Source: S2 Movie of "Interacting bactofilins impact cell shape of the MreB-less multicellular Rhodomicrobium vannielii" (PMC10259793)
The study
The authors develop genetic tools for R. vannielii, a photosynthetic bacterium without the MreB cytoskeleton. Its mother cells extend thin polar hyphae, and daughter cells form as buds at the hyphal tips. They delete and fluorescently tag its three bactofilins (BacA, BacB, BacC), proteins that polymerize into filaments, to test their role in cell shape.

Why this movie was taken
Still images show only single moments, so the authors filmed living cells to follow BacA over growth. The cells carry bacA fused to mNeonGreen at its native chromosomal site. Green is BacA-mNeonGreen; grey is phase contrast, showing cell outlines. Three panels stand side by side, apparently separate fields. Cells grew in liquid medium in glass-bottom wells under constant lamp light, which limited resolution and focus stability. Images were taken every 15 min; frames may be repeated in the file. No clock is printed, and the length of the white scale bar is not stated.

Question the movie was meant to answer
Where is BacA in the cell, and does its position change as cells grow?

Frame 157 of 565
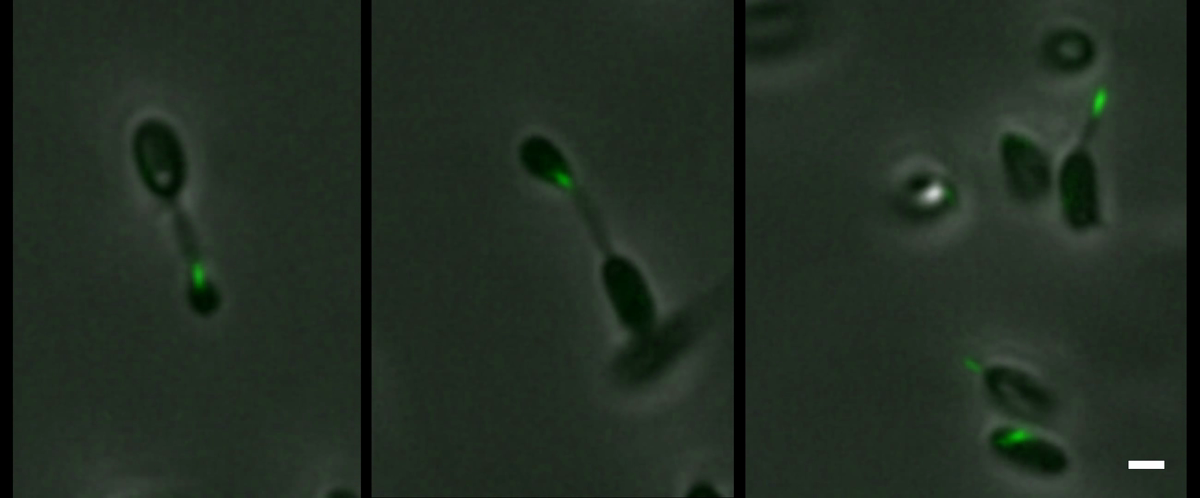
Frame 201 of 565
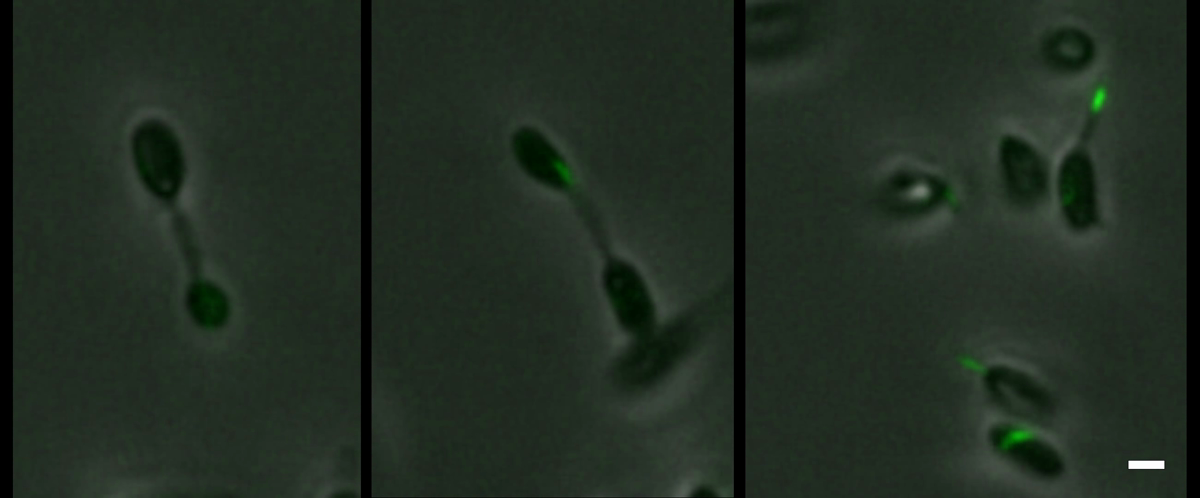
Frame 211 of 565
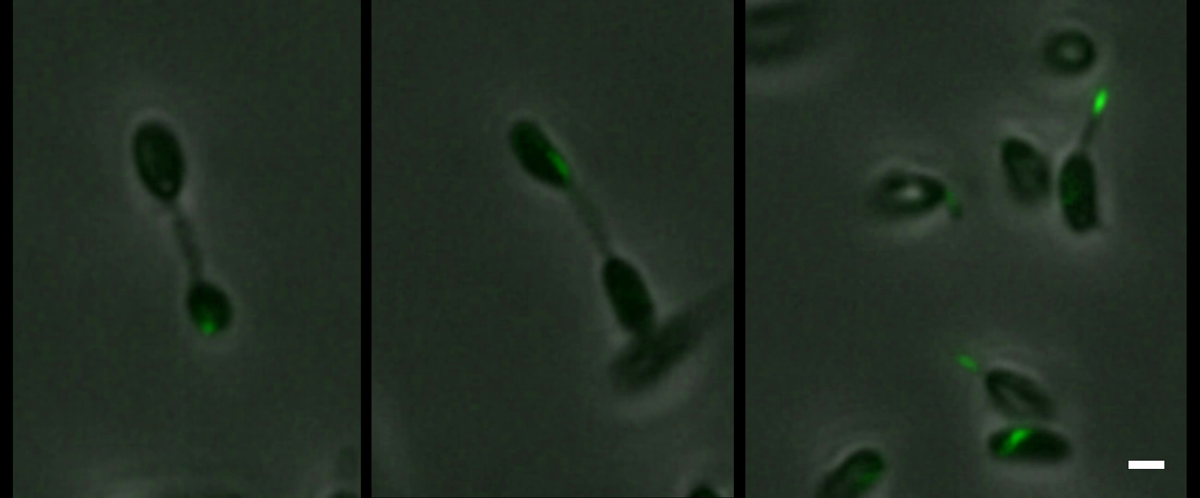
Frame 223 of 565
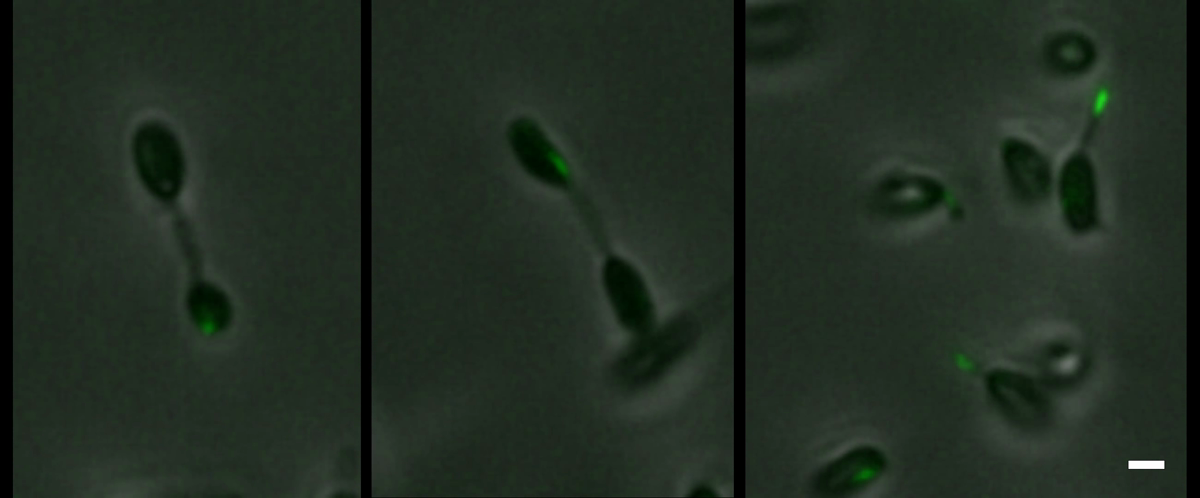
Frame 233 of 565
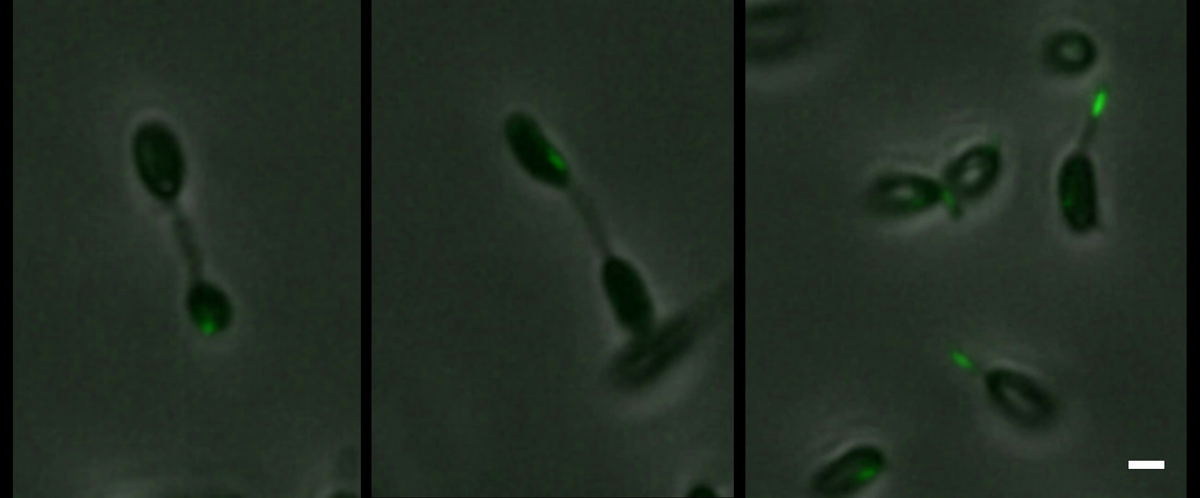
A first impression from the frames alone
BacA goes from the bud junction, through a diffuse bud-filling state, to the bud's free pole in about two imaging steps. Seen: a compact focus at the hypha-facing end of the bud (frame 194) is replaced by diffuse signal filling the bud (frame 201), then by a small patch at the opposite pole (frame 210). My notes record nearly constant total signal in hypha and bud. Known: bactofilins are usually regarded as stable, nucleotide-independent polymers, so taking down and rebuilding an assembly within about 30 min would be unexpected. Inference: one pool disassembles, is released into the daughter and reassembles at the pole where, in the study's wild-type movie, an attached daughter later grows its own hypha. BacA would then be handed to the daughter and mark its next growth site before outgrowth. Weakness: the diffuse and polar states each rest on one real image, and the panel then repeats its last image.

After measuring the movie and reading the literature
BacA leaves bud neck for bud's far end
In one of two buds that could be followed to this size, a cell-shape protein held for about an hour at the bud's neck spread across the bud in the next picture and gathered near its far end in the one after, but one picture per stage cannot show whether its filament fell apart or simply moved.

Rhodomicrobium buds at the tip of a hypha, and BacA sits just behind that tip as it grows. What happens to it when the bud becomes a cell? This movie follows only two buds far enough, and the event occurs in one.

In the left panel BacA lies in the hypha until frame 153, then forms a tight focus at the hypha-bud junction for five real images, about an hour. In the next image the focus is gone and weak signal covers the bud; in the next, a patch lies near the far end. Hypha signal falls from 19,045 to 4,554 to about zero, in-bud signal rises from 12,126 to 23,518 and stays at 23,818, and the centroid crosses the bud. Phase sharpness and clean background noise do not change, and blurring either neighbour in place does not reproduce the middle image. The redistribution is real. The panel then repeats its last image, so haze and patch rest on one exposure each.

The mechanism is untested. Z-stacks, photoconversion and longer filming do not exist here. A filled bud (R2 0.69) and a patch moved to mid-bud and blurred (0.71) describe the haze equally well. Total signal rises 41% in the diffuse image, so "nearly constant" is too strong. The patch is 27-36 degrees off the long axis, and no hypha is filmed. In S1 a wild-type attached daughter does grow a hypha from its free pole, but nothing links that to BacA.

The second bud speaks against a general rule. Its BacA also jumps from hypha to junction, but then enters as a filament that lengthens along one wall, with no dispersal or far-end patch, although the bud grows larger. Right-panel buds stay too small by eye; my area measurement there failed.

The source paper uses the movie only to say BacA stays with hyphal tips. It reports random positions in cells without hyphae, and Fig 3A shows an attached daughter with BacA at its free pole. The end state is pictured; the transition is not described in the passages read. In Hyphomonas neptunium BacA moves from stalk base to bud neck, 20-40% of molecules are mobile, and partial disassembly with diffusion to the bud is already proposed.

I favour release from the junction and redistribution in this daughter, route unknown. What is left as new is one neck-to-far-end move in one attached bud.

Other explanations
1. One pool disassembles, disperses and reassembles at the future growth pole (first reader). About 10% for the whole chain. For: haze matches a filled bud (R2 0.69); S1 daughter grows from its free pole. Against: a patch moved to mid-bud and blurred (sigma 10 px) fits as well (0.71); total signal jumps 41%; patch 27-36 degrees off the axis; no hypha filmed; 0 of 1 other bud.
2. An intact filament or ring slides or turns in the bud and is out of plane in frame 198. About 25%. This is one route within the best explanation, so the figures overlap. For: equal fit; the middle bud shows a filament reshaping without dispersing. Against: haze covers nearly the whole outline.
3. Stage focus loss or in-place blur. Under 5%.
4. Degradation plus new synthesis. Under 5% for all of it, since in-bud signal doubles within 15 min; partial turnover not excluded.

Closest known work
Nearest: PMC10945521 (opened), Hyphomonas neptunium BacA-YFP. Same: stalked budding species; BacA goes from stalk base to bud neck and stays there up to division; sits at the swimmer pole where the stalk then forms; about 60% static molecules in swimmers, 80% in budding cells; authors suggest partial disassembly and diffusion to the bud compartment. Left as new: a neck-to-far-end move inside a still-attached daughter, in one bud.
PMC10259793 (source, opened): free-pole BacA in a still.
PMC12364344 (opened by keyword), Asticcacaulis: BacA foci at stalk bases, polymerization mutants diffuse; no daughter handover in passages read.
PMC4627819 (abstract only): Bacillus BacE assemblies highly mobile, BacF relatively static.
PMC12448750 (abstract only): nucleotide-independent, membrane-associated filaments.

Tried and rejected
In-place blur of the earlier or later focus, and a time-average of both, rejected for frame 198 (R2 0.27, 0.46, 0.37). Filled bud and shifted blurred patch not separable (0.69, 0.71); a membrane shell did not help (0.688). An elongated Gaussian fits slightly better than a filled bud (0.79 against 0.74, tighter crop) but has more parameters. Total signal is not constant. The middle bud gave no repeat. For the right panel, my bud-area boxes missed three of four buds, and the fourth was contaminated by other cells, so those numbers are unusable; by eye its attached buds stay small with BacA in the hypha behind them, so they do not reach the stage in question.

